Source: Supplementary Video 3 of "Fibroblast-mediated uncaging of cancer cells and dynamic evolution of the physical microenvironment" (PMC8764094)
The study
The authors embed MDA-MB-231 human breast cancer cells, with or without primary normal human lung fibroblasts (NHLFs), in 3D collagen I gels (2 mg/mL), and test how fibroblasts and matrix metalloproteinases (MMPs) affect cancer cell migration and the surrounding matrix.

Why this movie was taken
It compares fibroblast-containing gels with and without GM6001, a pan-MMP inhibitor. Four panels: a and b, no drug; c and d, 20 µM GM6001. The text cites it for co-cultures with relatively high fibroblast concentration; the exact cell ratio is not given, and the legend's seeding density (24000K/ml) may be a misprint. The frames are greyscale and look like transmitted light, with no fluorescent marker, so the two cell types are not distinguished by colour. All panels cover about 24 to 36 h after embedding; the frame interval is not stated and no clock is printed. The panels may not all have the same number of images; a plain white panel probably means no image there. Scale bar 50 µm.

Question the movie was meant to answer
How do the gel and the cells in it behave over this period, and does MMP inhibition make a difference?

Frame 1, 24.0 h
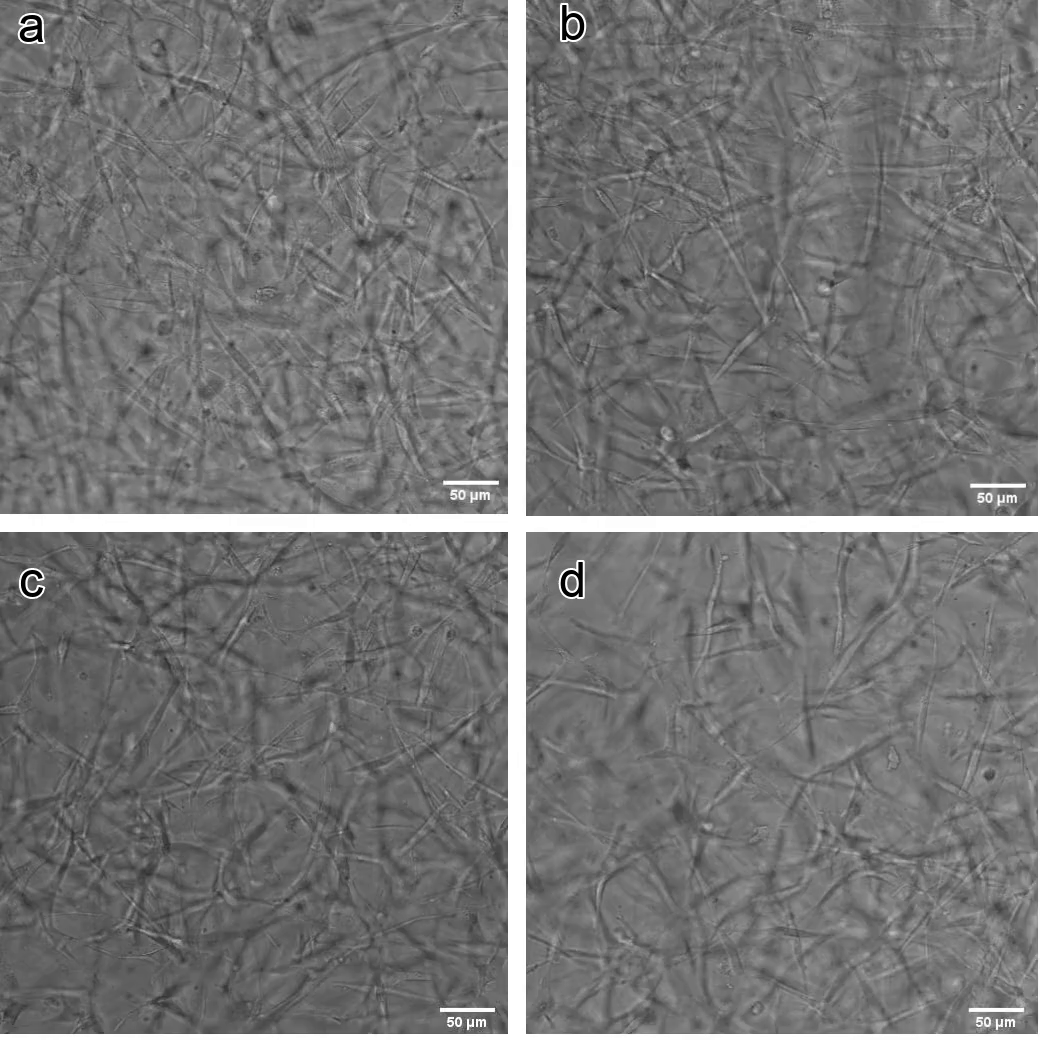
By a day after embedding, the cells in all four gels have spread into a crowded three-dimensional network: long, thin spindles cross at many angles, many blurred because they lie above or below the focal plane. Most are probably fibroblasts, given the high fibroblast seeding and their slender shape, but MDA-MB-231 cells also elongate in collagen, so shape alone cannot identify them. The few compact, rounded cells could be cancer cells, or dividing or dying cells of either type.

In such gels, cells are known to grip collagen fibrils through integrins and pull on them with actomyosin. Because the fibrils are linked, many fibroblasts pulling together can compact the whole gel and carry neighbouring cells with it. MMPs, including membrane-anchored MT1-MMP, cut collagen, opening paths and also releasing or weakening the fibres that bear this tension. GM6001 blocks their catalytic zinc but does not directly stop myosin, so the experiment asks which behaviours need proteolysis.

Cells in the GM6001 gels are also well elongated, so spreading to this extent has not required full MMP activity, assuming the drug was present from early on. The untreated fields look somewhat more crowded, which may reflect only local density. One frame cannot show traction or migration, and the collagen fibrils themselves are not clearly resolved.

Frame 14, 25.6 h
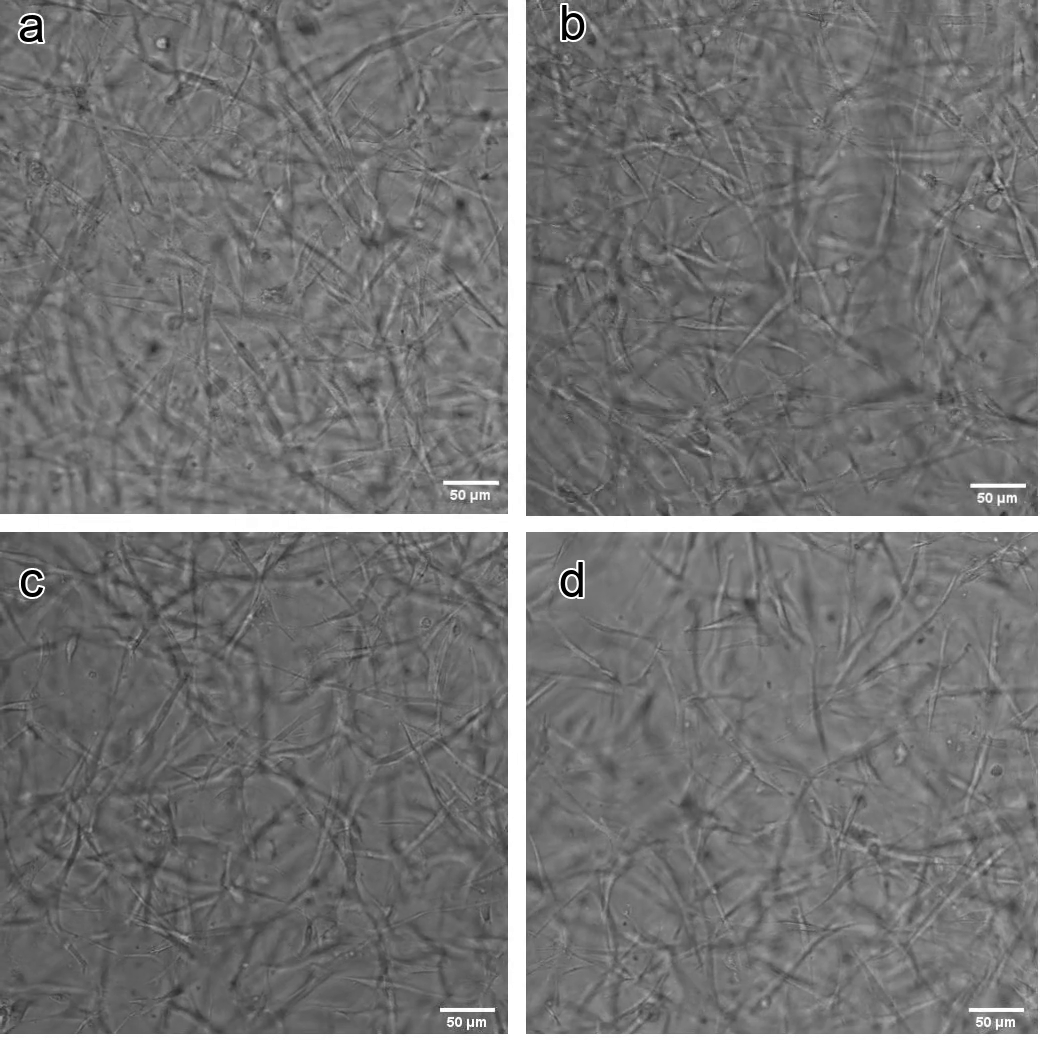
The untreated gel in panel b is deforming and carrying its cells together. Over about 1.6 h a pair of crossed spindles and the rounded cell beside them move the same way, by roughly 25 to 30 µm, while keeping much of their arrangement, and more than half of this comes after 25.0 h. Cells crawling independently would head in different directions, so tissue-scale contraction pulling on linked fibrils is the likelier cause. The movement is graded: cells on one side of the field travel about 30 µm and those on the other about 17 µm, so the matrix between them is being squeezed by a few per cent. Some cells also go in or out of focus, so the gel may be shifting in depth too.

The other untreated gel, a, and both GM6001 gels, c and d, all slide about 8 µm in much the same sideways direction without being squeezed, their networks intact and only some spindles changing shape or position. A slide shared by separate gels is probably stage drift, so part of gel b's displacement, but not its gradient, may be drift as well. Because the two untreated gels differ so much, this interval cannot assign the deformation to MMP activity. Local cell density, gel attachment or the timing of a sudden yield could explain it equally well.

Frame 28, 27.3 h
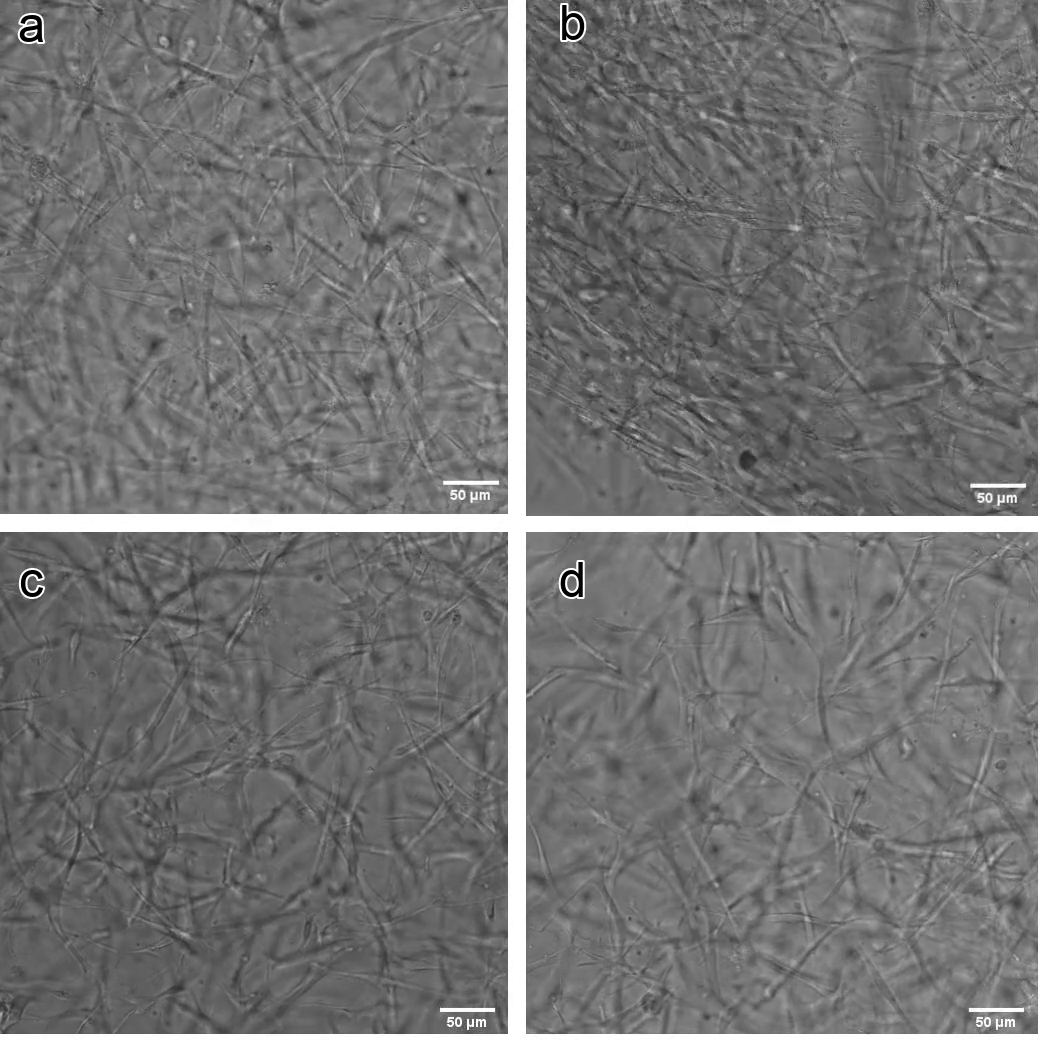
The untreated gel in panel b is now compacting, and its free margin is pulling inward across the field. A diagonal edge emerges at the lower left from about 26.4 h and leaves a nearly cell-free area behind it. The spindles just inside crowd together and lie largely parallel to the edge, while the crossed pair deeper in the gel is carried about 40 to 50 µm by 27.0 h and then lost in the crowd. Cells on the right move only about 20 to 30 µm, so the gel is being compressed rather than merely drifting, which strengthens the earlier reading.

Probably the combined actomyosin pull of many cells has exceeded what anchored this margin, either by detaching it or by rupturing fibrils weakened by MMPs; the frames cannot tell which. Tension along a free edge is known to align cells with it, though crowding and rotation by the compacting matrix could also do so.

Gels a, c and d keep their networks in place with only local cell changes. Because untreated a also holds, an MMP effect remains unproven.

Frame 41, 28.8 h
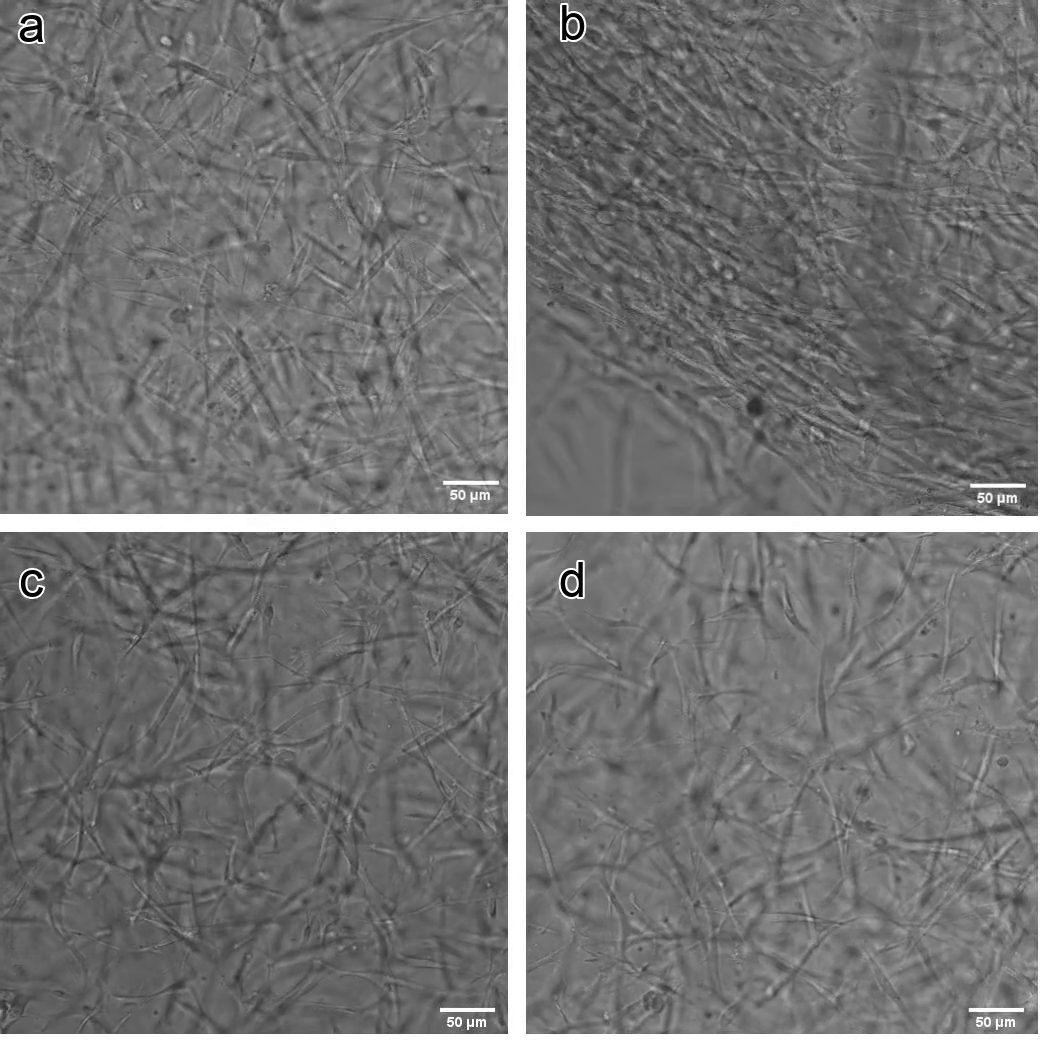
The untreated gel in panel b collapses fastest near the start of this interval and then slows. Tissue inside the margin moves up to about 10 µm between successive images, roughly 13 minutes apart, at about 27.8 h, but only about half that by 28.8 h. A dark rounded body just inside the margin, probably a dead or rounded cell carried passively, travels about 50 µm in 1.5 h, roughly two-thirds of it before 28.1 h. The cell-free area behind the margin widens, and the spindles ahead of it close up into a dense band, mostly parallel to the edge. Crossing cells are now rarer there, so alignment reaches deeper into the gel than before.

Slowing would fit a gel that has shed much of its stored tension, while packed collagen and cells increasingly resist further compression; remaining attachments could also brake it. Blurred strands remain in the vacated area, perhaps cells or matrix still anchored at another depth.

Gels a, c and d change only locally, with spindles extending, shortening or shifting inside stable networks. Cell remodelling therefore continues under GM6001 without collapse, but untreated a behaves likewise, so the drug's effect is still unresolved.

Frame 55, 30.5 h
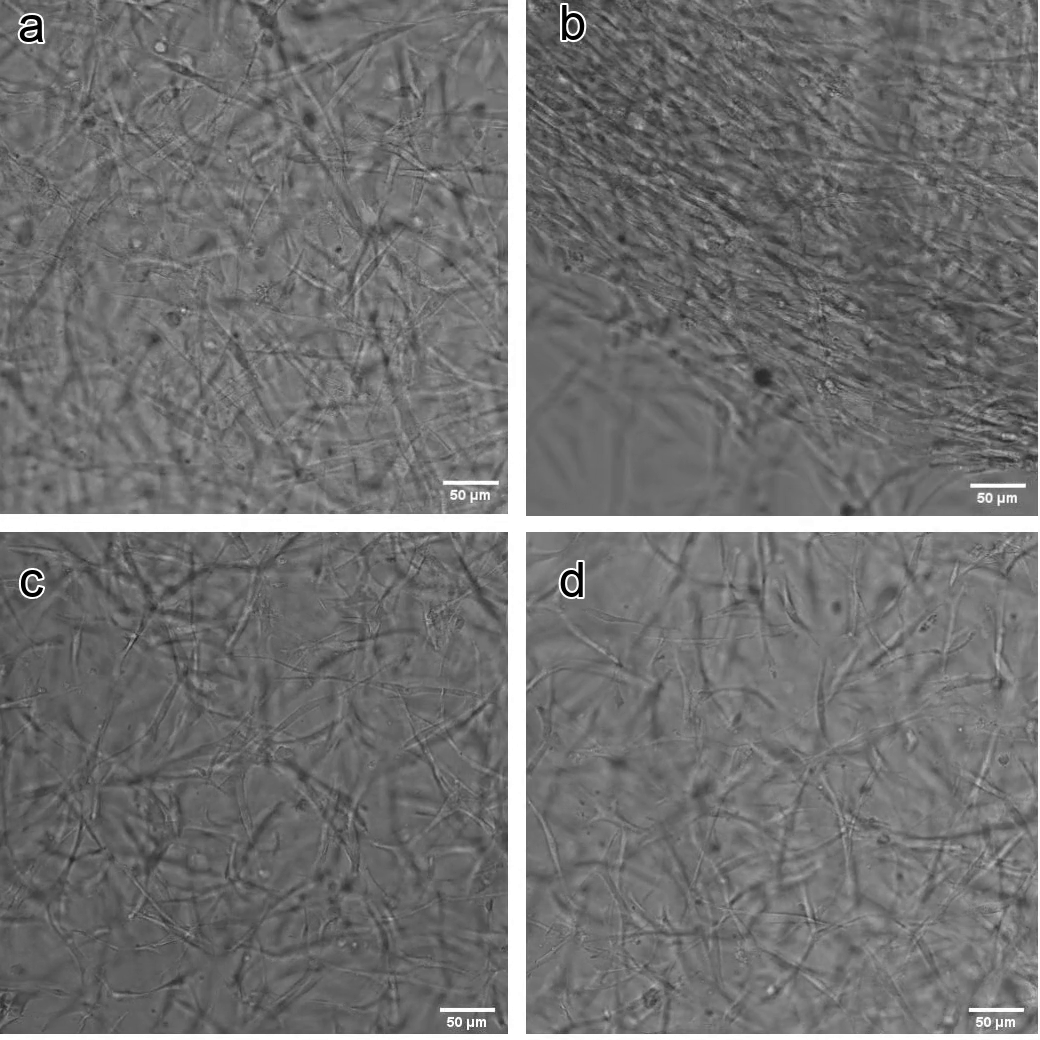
The untreated gel in panel b is still compacting, but more slowly and at a fairly steady pace. The dark rounded body near the margin is carried about another 25 to 30 µm inward in 1.7 h, roughly half its previous speed. Compaction also spreads sideways: the looser cells on the right close into the dense, mostly aligned band, and the margin there pulls clear of the vacated area.

Blurred strands in that area stay almost in place while the margin moves past them, so stage drift cannot explain the motion. They are probably cells attached at another depth, perhaps to the dish. The steady creep suggests that cells keep pulling, since a purely elastic recoil would be expected to fade quickly, although slow fluid drainage from collagen could also prolong it.

Gels a, c and d hold their networks while individual spindles shift or change shape. Compaction remains limited to one of two untreated gels, so the drug comparison is unchanged.

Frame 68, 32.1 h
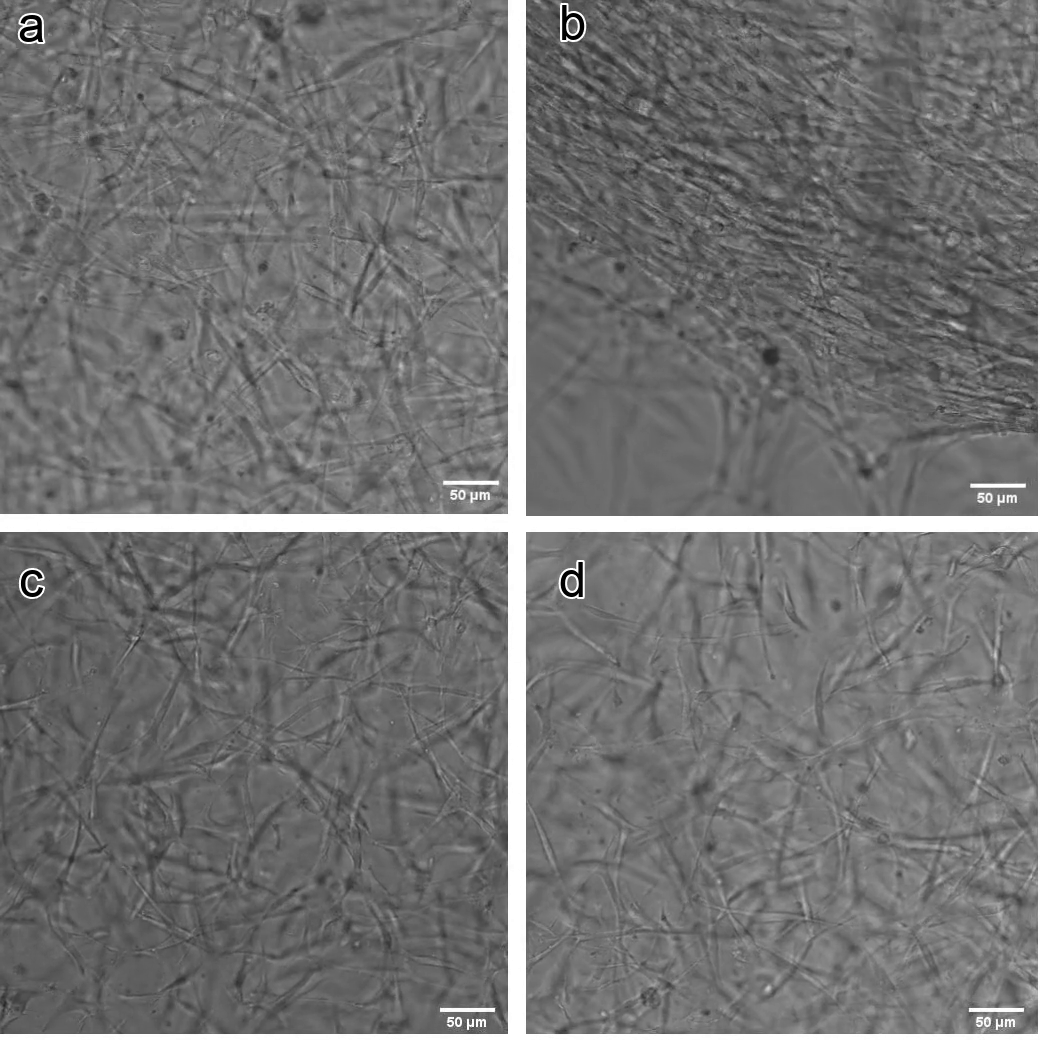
The untreated gel in panel b is still compacting, now unevenly along its margin. The dark rounded body is carried about 20 µm in 1.6 h, slightly slower than before, whereas the margin to its right retreats roughly 30 µm. Strands between the margin and the vacated area become more obvious, converge on a dark knot and move inward with it, by about as much as the nearby margin. At least some of the blurred strands noted earlier are therefore linked to the compacting gel rather than independent of it. They are probably cells and collagen under tension, still held elsewhere; local tethering could explain why the margin curves and retreats unevenly.

Untreated gel a has now begun to move as a sheet. From about 31 h its cells all shift the same way, by 15 to 19 µm near the upper edge, 11 to 13 µm in the middle and only 5 to 8 µm at the bottom. The ordered gradient means the matrix is being squeezed, by about 3 per cent, which drift or a focus change alone would not produce, so this is probably early compaction. GM6001 gels c and d move only 1 to 2 µm, with local spindle changes. An MMP contribution becomes more plausible but is still not demonstrated.

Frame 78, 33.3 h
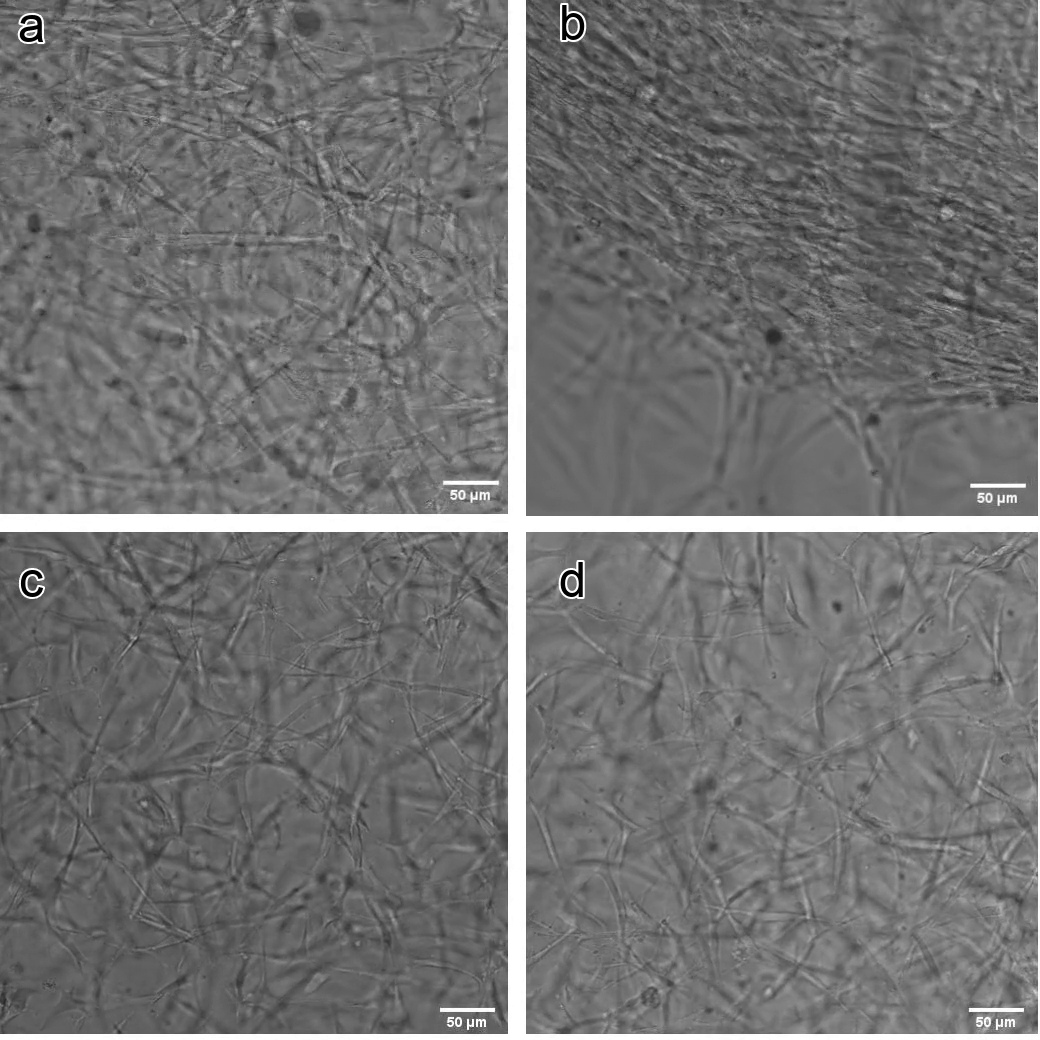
Untreated gel a is now clearly compacting, while gel b continues at a steady pace. In gel a the cells near the upper edge are carried roughly 25 to 30 µm in 1.2 h, those in the middle about 15 to 20 µm and those at the bottom only 5 to 8 µm, all in nearly the same direction, so the sheet is being squeezed about three times faster than before. Spindles in the upper part begin to line up, and many leave focus while others sharpen, so the gel is probably shifting in depth as well.

In gel b the dark rounded body is carried about 18 µm and the margin to its right retreats about 27 µm, close to the previous rates. The dark knot outside the margin travels nearly 50 µm, faster than the gel edge, and trails a lengthening, straight strand. This strand is probably cells and collagen drawn out as a tether between the gel and a remaining anchor; continued pull by the cells would explain it, though passive relaxation may contribute.

GM6001 gels c and d remain stable with only local spindle changes. Both untreated gels now compact and neither treated gel does, which makes an MMP contribution more plausible but not proven.

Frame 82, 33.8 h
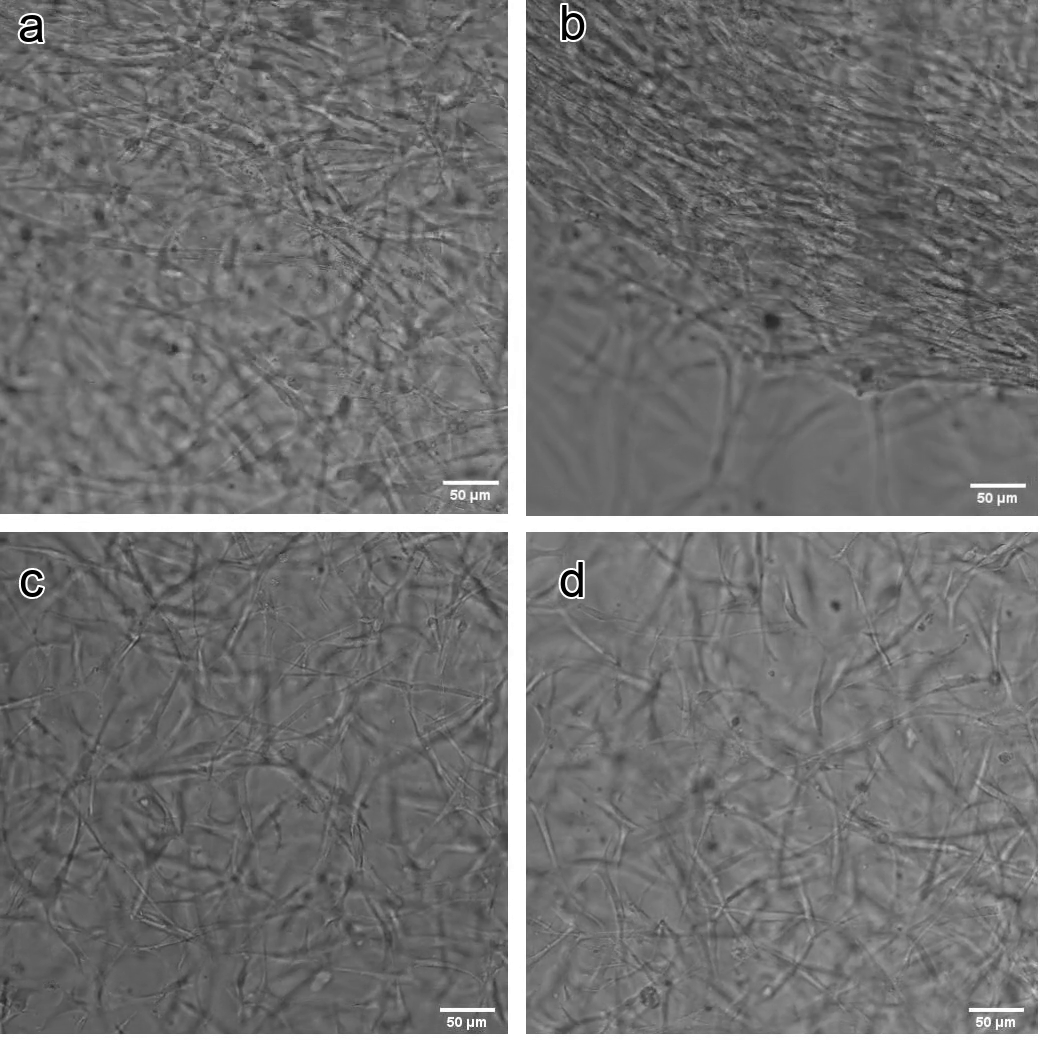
The untreated gel in panel b has now reeled in one of its outlying connections. The dark knot outside the margin moves about 40 µm in half an hour and joins the gel edge, with roughly three-quarters of that movement before 33.6 h. The dark rounded body deeper inside advances only about 15 µm. Such a jump is better explained by a local attachment slipping or breaking and the strand recoiling than by steady cell pull. Only a thin, faint strand still runs outward from the knot, so some connection probably remains and holds the margin in a small point.

Untreated gel a keeps compacting at about its highest rate so far. Most of its cells move some 10 to 18 µm in half an hour, those at the bottom somewhat less, and spindles in the upper part become markedly more parallel. At the same time the sharply focused cells are replaced: a long spindle in mid-gel fades, other cells sharpen along a diagonal band, and the lower left blurs. The squeezed gel is therefore probably also moving in depth; focus drift could add to the blurring but not to the sideways travel.

GM6001 gels c and d hold their networks almost unchanged.

